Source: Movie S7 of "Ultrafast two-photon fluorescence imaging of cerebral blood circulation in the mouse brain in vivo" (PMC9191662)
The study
The authors add an ultrafast line-scanning module (FACED) to a two-photon microscope and film blood flow through a cranial window in the cortex of head-fixed wild-type (C57BL/6J) mice, awake unless stated otherwise.

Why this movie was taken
It is an example of two-dimensional velocity mapping in a vessel wide enough for red blood cells to travel side by side, here an unbranched arteriole. Right panel ("Raw image"): blood plasma is labelled with an injected dextran-conjugated dye (FITC or Rhodamine B; which one is not stated for this movie) and is bright; red blood cells are unlabelled and dark. Left panel ("Velocity Map"): flow speed computed from the images by the SIFT flow method, colour bar in mm/s (blue slow, red fast); black arrows give flow direction and, by length, speed. Values outside a hand-drawn vessel outline are set to zero. Images were acquired at 1,000 frames per second; the printed clock runs from 0.000 to 0.950 s. Field of view 80 µm × 50 µm.

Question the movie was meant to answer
How is flow velocity distributed within the vessel, and does it change over time?

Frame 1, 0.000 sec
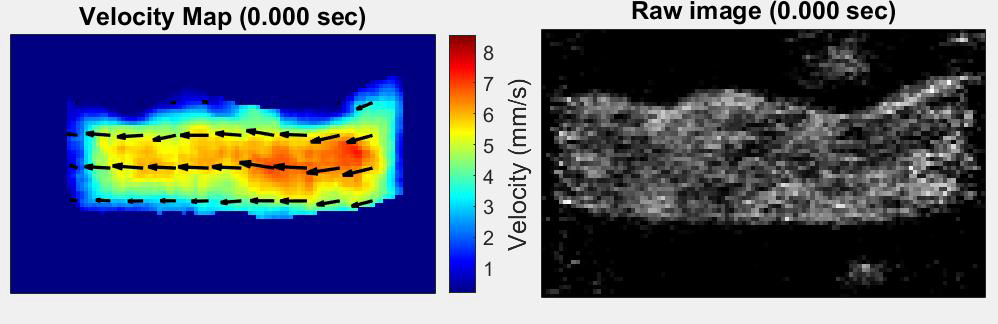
An unbranched cortical arteriole, about 20–25 µm across, is carrying blood through the brain of a living mouse. Labelled plasma fills its lumen, and unlabelled red cells, each about 6 µm wide in mice, travel several abreast as dark gaps. Arterioles are lined by endothelium and wrapped in smooth muscle, neither labelled here. Muscle tone sets the diameter over seconds, while the heartbeat drives pressure pulses that should reach this vessel; a mouse heart beats roughly 8–12 times per second, so 0.95 s should span several beats. The experiment asks how speed varies across the lumen and whether it pulses.

At this instant flow is brisk and one-directional, with all clear arrows running along the axis. The core moves at about 5.5–7.5 mm/s and the margins at about 2–4 mm/s, as expected when viscous drag holds blood back at the wall. The core is fastest toward the upstream end, where the lumen flares rather than narrows, so perhaps the optical section cuts closer to the axis there; the drop at both ends of the map is probably a computational edge effect. A plasma-rich strip lines one wall upstream, consistent with a cell-poor layer. The small plasma patches outside are probably capillaries crossing the plane. One frame cannot reveal the cardiac phase.

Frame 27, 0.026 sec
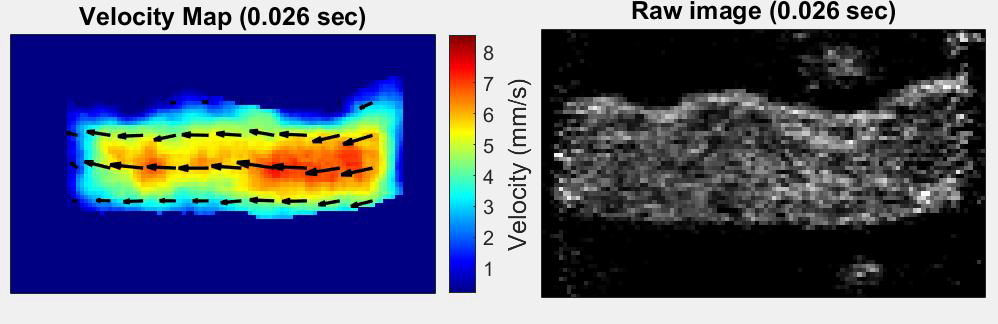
Blood in the arteriole speeds up and then slows again, while its direction and layered profile persist. The upstream core climbs from about 7 mm/s to just over 8 mm/s at 0.012–0.016 s, then falls back to about 7 by 0.026 s. The downstream core rises and falls with it, by less, and the margins barely change. A smooth swing shared along the lumen suggests a brief rise in driving pressure, probably the crest of a cardiac pulse. One rise is not a rhythm, though, and changing red-cell texture could bias the estimate. The wall outline holds steady, so dilation by smooth muscle, which is far slower, is an unlikely cause.

At these speeds core blood covers roughly 160–200 µm in 26 ms, so the red-cell pattern is wholly replaced. The plasma-rich rim along one wall stays, which strengthens the cell-poor layer reading. The fastest spot includes the flared upstream end, so narrowing alone cannot explain it.

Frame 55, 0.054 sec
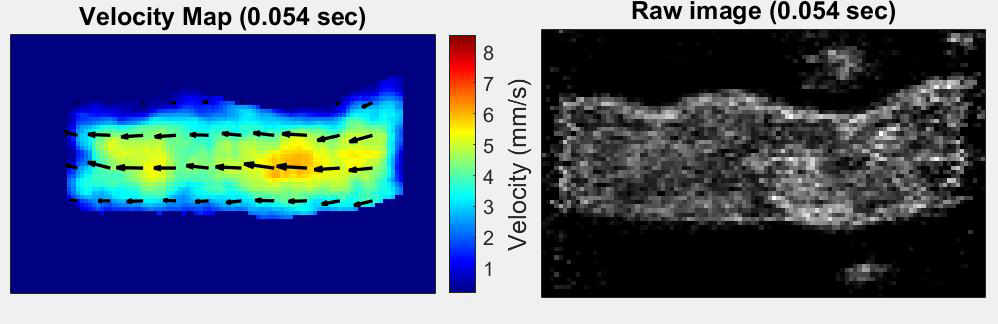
The arteriole's blood is now decelerating along the whole segment, as expected when driving pressure falls after a cardiac crest. Between 0.026 and 0.054 s the upstream core drops from over 7 mm/s to about 6, and the downstream core from about 6.5 to just over 5, in a fairly even decline. Flow nevertheless stays forward, probably because recoiling elastic arteries upstream keep pushing blood between ejections. About 40 ms of net decline since the crest fits a mouse beat of roughly 100 ms, but the next upstroke is still needed. Lumen width does not change detectably, so falling pressure explains the slowing better than constriction.

The fastest blood now lies where the wall bows inward, with a weaker maximum near the second indentation and slower flow at the bulge between. Narrowing therefore probably shapes the profile more than I allowed earlier, though depth is unseen. Transient plasma-rich patches, one in the upstream half now, suggest unevenly packed red cells.

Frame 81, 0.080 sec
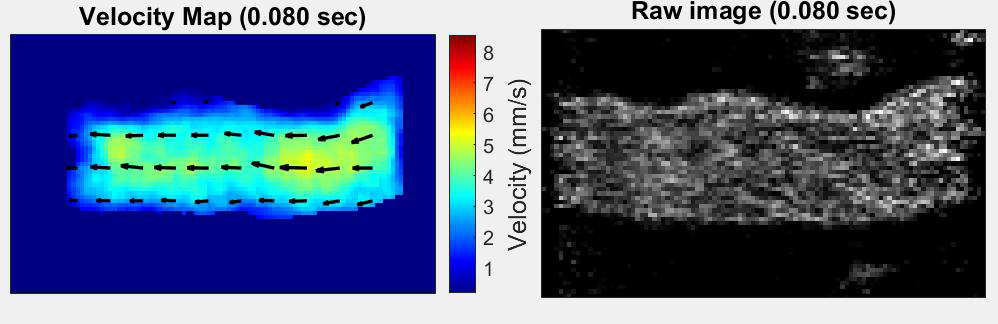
Flow in the arteriole keeps slowing, but the decline is levelling off, as expected late in the run-off between heartbeats when arterial pressure nears its minimum. The upstream core eases from about 6 to just over 5 mm/s by 0.072 s, then barely changes through 0.080 s. The downstream core falls from about 5.5 to roughly 4.5. The core is now about a third below its 0.012–0.016 s crest, some 65 ms ago, so a beat near 100 ms remains plausible, but no upstroke has appeared. The margins, already slow, lose less speed, so the core-to-edge contrast weakens, implying lower shear on the endothelium.

The wall is not quite still: one wall retreats by about 0.3–0.4 µm, and the lumen is about 0.2 µm, or 1%, narrower than at the crest. Passive recoil as distending pressure falls probably explains this, and it is too small to set the speed. Flow never reverses. The main maximum remains beside the inward-bowing wall, supporting a geometric cause, whereas the weak downstream maximum shifts farther downstream, so I trust its link to the second indentation less; passing red-cell texture may contribute. Plasma-rich patches still come and go within milliseconds.

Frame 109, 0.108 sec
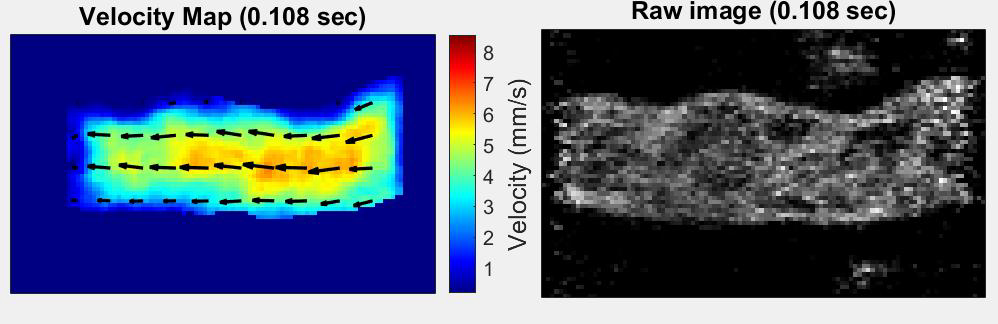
The arteriole's blood is accelerating again, the upstroke the cardiac explanation predicted. The upstream core sits at its minimum of just over 5 mm/s until about 0.084 s, then climbs to just over 6 by 0.108 s, while the margins gain less. The core-to-edge contrast therefore steepens again, and wall shear probably rises with it. The lumen outline does not widen detectably, so rising driving pressure explains this better than dilation. With no crest yet, the beat must last more than about 90 ms, still within the normal mouse range.

The middle of the segment speeds up most, from about 4 to nearly 6 mm/s, joining the fast zone beside the indentation, while the downstream end gains little. This is not the pulse travelling: arterial pressure waves generally move at roughly metres per second and would cross 80 µm in under one frame. Changing red-cell packing, which affects velocity tracking, probably contributes; a compact plasma-rich gap appears near the axis at 0.100 s.

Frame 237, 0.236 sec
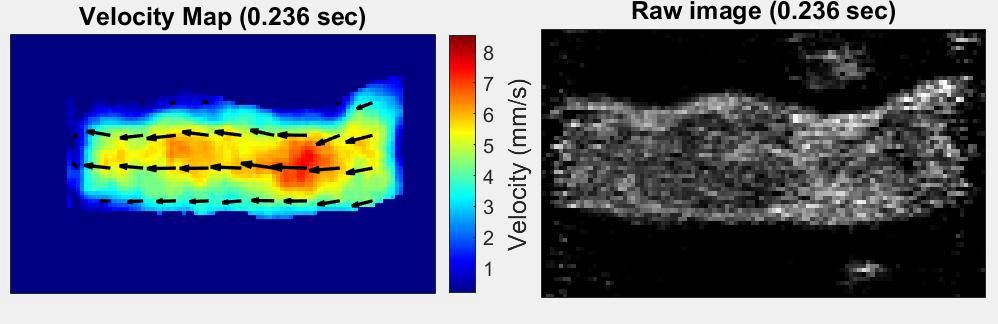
The arteriole's blood completes a full pulse and starts another, so the speed swing now looks like a heartbeat rhythm. Core flow beside the indentation crests at just over 7 mm/s near 0.128 s, falls to about 4.5 by 0.192 s, then climbs past 7 by 0.236 s. Crest-to-crest and trough-to-trough spacings are both about 110 ms, roughly nine beats per second and normal for a mouse. The rise, about 50 ms, is quicker than the fall, about 65 ms, consistent with ejection followed by elastic run-off.

Flow stays forward even at this trough, which is slightly deeper than the last; breathing or beat-to-beat variation could contribute. The core-to-edge contrast flattens there and returns with speed, so wall shear probably pulses too. The lumen also widens by about 1% roughly 20 ms after the speed crest, and both walls sway together by a few tenths of a micrometre, probably passive responses to the pressure pulse. Beneath that pulse the lumen has lost about 0.4 µm of width since the start, too gradual to cause the speed swing.

The main maximum returns to the indentation, supporting narrowing as its cause. The weaker downstream maximum lies nearer the bulge, so my link to the second indentation now looks wrong.

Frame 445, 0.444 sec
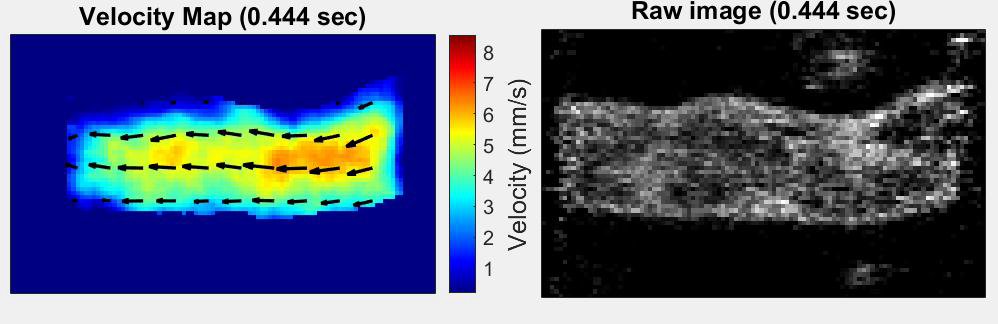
The arteriole is still receiving cardiac pressure pulses, now about four beats into the record, while its lumen slowly narrows. Flow crests near 0.242 s, falls to a trough near 0.296 s, and crests again beside the indentation at just over 7 mm/s near 0.350 s. It then drops to about 4.5 by 0.404 s and is back above 6 at 0.444 s. The last two troughs lie about 110 ms apart. Core flow drops about 40% between crest and trough without reversing, so elastic arteries upstream have only partly smoothed the pulse. This fall takes about 60 ms.

The lumen still swells by about 1% with each beat, but its mean width is now about 22 µm, some 0.9 µm or 4% less than at the start, as both walls creep inward along most of the segment. Smooth-muscle constriction is the likeliest reading: in other mouse arterioles, light-triggered constriction began within about 0.3 s (PMC9481242). A slow shift of the tissue through the optical section could also thin the visible lumen. The indentation stays marginally fastest even at the trough, which favours lasting geometry. Plasma-rich patches, one now spreading inward from the indented wall, probably mark gaps in red-cell packing.

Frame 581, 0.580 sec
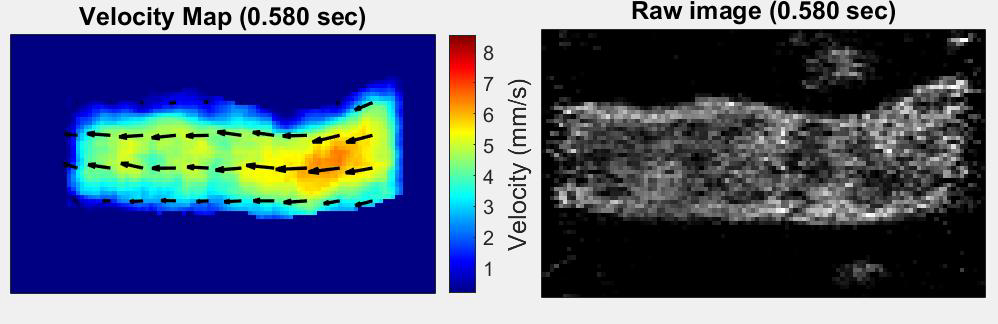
The arteriole takes another heartbeat and has just passed a further crest. Core flow beside the indentation peaks at about 7 mm/s near 0.456 s, falls to about 4–4.5 near 0.515 s, crests again near 0.570 s, and at 0.580 s is easing at just over 6. Both turning points come roughly 110 ms after their predecessors, supporting a steady rate near nine beats per second. The fall takes about 60 ms and the rise about 50, which keeps the quick-rise, slower-fall pattern of an ejected pulse.

This is a weak beat: mean core speed over it is about 10% below the first beats, and the crest is lower. The lumen keeps narrowing, now about 1 µm or 5% below its starting width. A slower mean flow through a narrower lumen suggests that resistance has risen, though breathing or tissue movement could contribute.

In so small a vessel viscosity dominates inertia, so speeds should scale together through the beat. They do not quite: the indentation barely stands out at 0.512 s, so I overstated its lead at every trough, and blood near the bulge is now slower than at 0.444 s despite similar upstream speed. With no branch to divert flow, shifting red-cell packing probably affects the tracking.

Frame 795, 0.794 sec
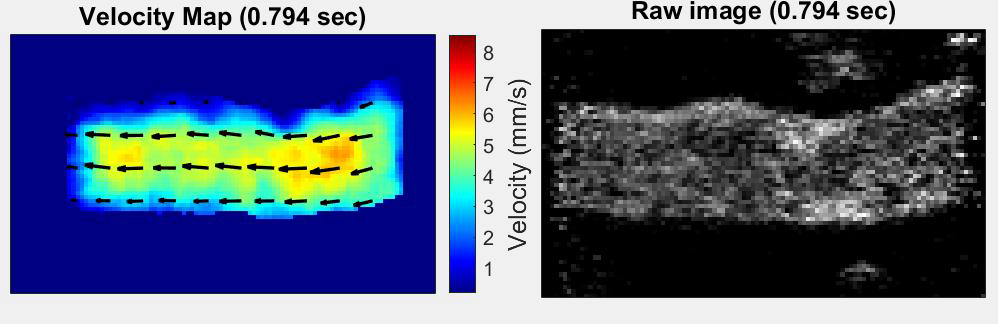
The arteriole receives two more cardiac pulses at the same rate. Core speed falls to a trough near 0.624 s, then rises to a weak crest near 0.674 s. It troughs again at about 4.5–5 mm/s near 0.726 s and climbs to about 7 near 0.780 s. By 0.794 s it is easing back toward 6. The two troughs lie about 104 ms apart. At 0.580 and 0.794 s, each soon after a crest, core speeds near the indentation are similar, so the weak beats have been followed by partial recovery.

The lumen goes on narrowing and is now about 1.5 µm or 6–7% below its starting width. Its inner plasma rim moves inward with the wall rather than fading, so dye loss is not the cause; slow constriction by smooth muscle remains likeliest.

At the 0.674 s crest, blood near the bulge and at the upstream end matches or beats blood at the indentation, so my claim that the indentation always leads was too strong. Mid-segment core drops to about 3 mm/s at 0.726 s. In an unbranched tube whose width varies only modestly, that dip is hard to explain as real flow alone; unseen depth or red-cell packing probably biases tracking. Plasma-rich patches recur beside the indented wall, perhaps where the cell-poor layer thickens.

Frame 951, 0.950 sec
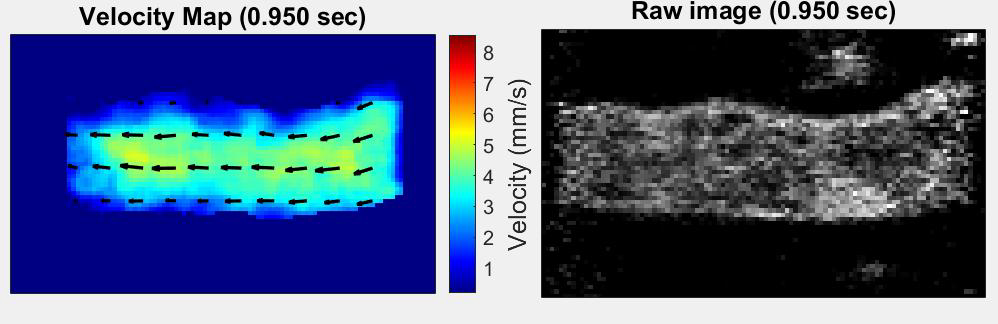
The arteriole ends the record still driven by the heartbeat. Core flow bottoms near 4–4.5 mm/s around 0.832 s, crests near 7 at 0.882–0.896 s, falls to about 4.5–5 by 0.936 s and has barely begun to recover at 0.950 s. From the trough near 0.080 to this one, eight beats average about 107 ms, or roughly 560 per minute, normal for a mouse. Flow never reverses, and pulsing pressure sets these swings.

The lumen ends about 1.6 µm or 7% narrower than it began, least at the upstream flare and most around the bulge. Smooth-muscle constriction fits. The neighbouring plasma patches have also changed brightness, one dimming by about a third, so slow tissue movement through the optical section is not excluded.

Drag at the wall keeps the margins slower throughout. The core beside the indentation leads clearly at the crest but not at 0.936–0.950 s, when downstream blood is slightly faster. Fixed narrowing alone should preserve its lead, so red-cell packing or tracking error probably contributes.

Plasma-rich patches reach toward the axis at 0.910 s and lie against the opposite wall at 0.950 s; these are probably passing gaps between red cells. Averaged over several beats, however, a rim about 2 µm thick still lines the whole indented wall, so a lasting cell-poor layer remains likely there.

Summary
Blood in this cortical arteriole is driven forward by pulsing pressure and held back by drag at the wall. Flow stays one-directional for the whole record. The fast core usually runs at 4.5–7 mm/s, touching 8 at 0.012–0.016 s, and the margins move more slowly throughout.

Core speed crests near 0.014, 0.128, 0.244, 0.348, 0.457, 0.568, 0.674, 0.777 and 0.885 s, with troughs between, from 0.078 to 0.938 s. Spacing averages about 107 ms, or roughly nine per second, which matches a mouse heartbeat, although no heart signal was recorded. Most beats rise in about 50 ms and fall in about 60. Mean core speed sags by roughly 10% around 0.52–0.62 s and then partly recovers.

The lumen is not static. It widens by about 1%, near the limit of measurement, some 20 ms after each speed crest, while both walls sway together by a few tenths of a micrometre. It also narrows steadily, from about 22.8 to 21.2 µm, or 7%, over the record. The narrowing is too gradual to cause the beat-by-beat swings, which pressure explains best.

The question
The movie answers both parts, the timing more clearly than the fine spatial map. Speed is highest in the core and falls toward both walls, as at 0.000 and 0.236 s. It changes rhythmically: the core beside the indentation exceeds 7 mm/s at 0.236 s but is only about 4.5–5 at 0.950 s, with 0.054 and 0.580 s in between. The core-to-edge difference falls from about 2.6 mm/s at crests to 1.5 at troughs, although the margins keep a similar fraction of core speed, as expected when viscosity dominates. The shift of the red-cell pattern in the raw images independently gives about 7 mm/s at crests and 4 at troughs.

Differences along the axis are only partly answered. The indentation leads at 0.236 and 0.054 s but not at 0.950 s, so tracking error may contribute. Wall values are also uncertain: the map is blurred and cut by a hand-drawn outline, and the raw pattern moves faster near the walls than the map shows.

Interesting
1. A plasma-rich band about 2 µm thick lines the whole indented wall, bulge and flare included, from start to end; a weaker one lines part of the opposite wall. It is probably a cell-poor layer, which would lower drag; moderately sure. Dye held at the endothelial surface could also contribute. Labelling red cells and imaging in depth would test this.

2. Both walls creep inward from the start, most around the bulge (about 9%) and least at the upstream flare (about 4%). With mean core speed about 5% lower at the end, volume flow would be down by roughly 15% if the lumen is round. Smooth-muscle constriction is the likeliest cause; moderately sure. Light-triggered constriction in awake mouse arterioles reaches a similar 4–7% (PMC9481242). Neighbouring plasma patches change brightness and shift slightly, so tissue moving through the focal plane is the main alternative. Longer volumetric recordings with labelled smooth muscle would tell these apart.

3. Speeds along the unbranched segment do not scale together: blood near the bulge is slow at 0.580 s, yet matches or leads the indentation at 0.674 s. Shifting red-cell packing may bias tracking or redistribute flow across the lumen; moderately sure about bias, less about redistribution. Tracer beads, volumetric imaging and simultaneous ECG would test both.

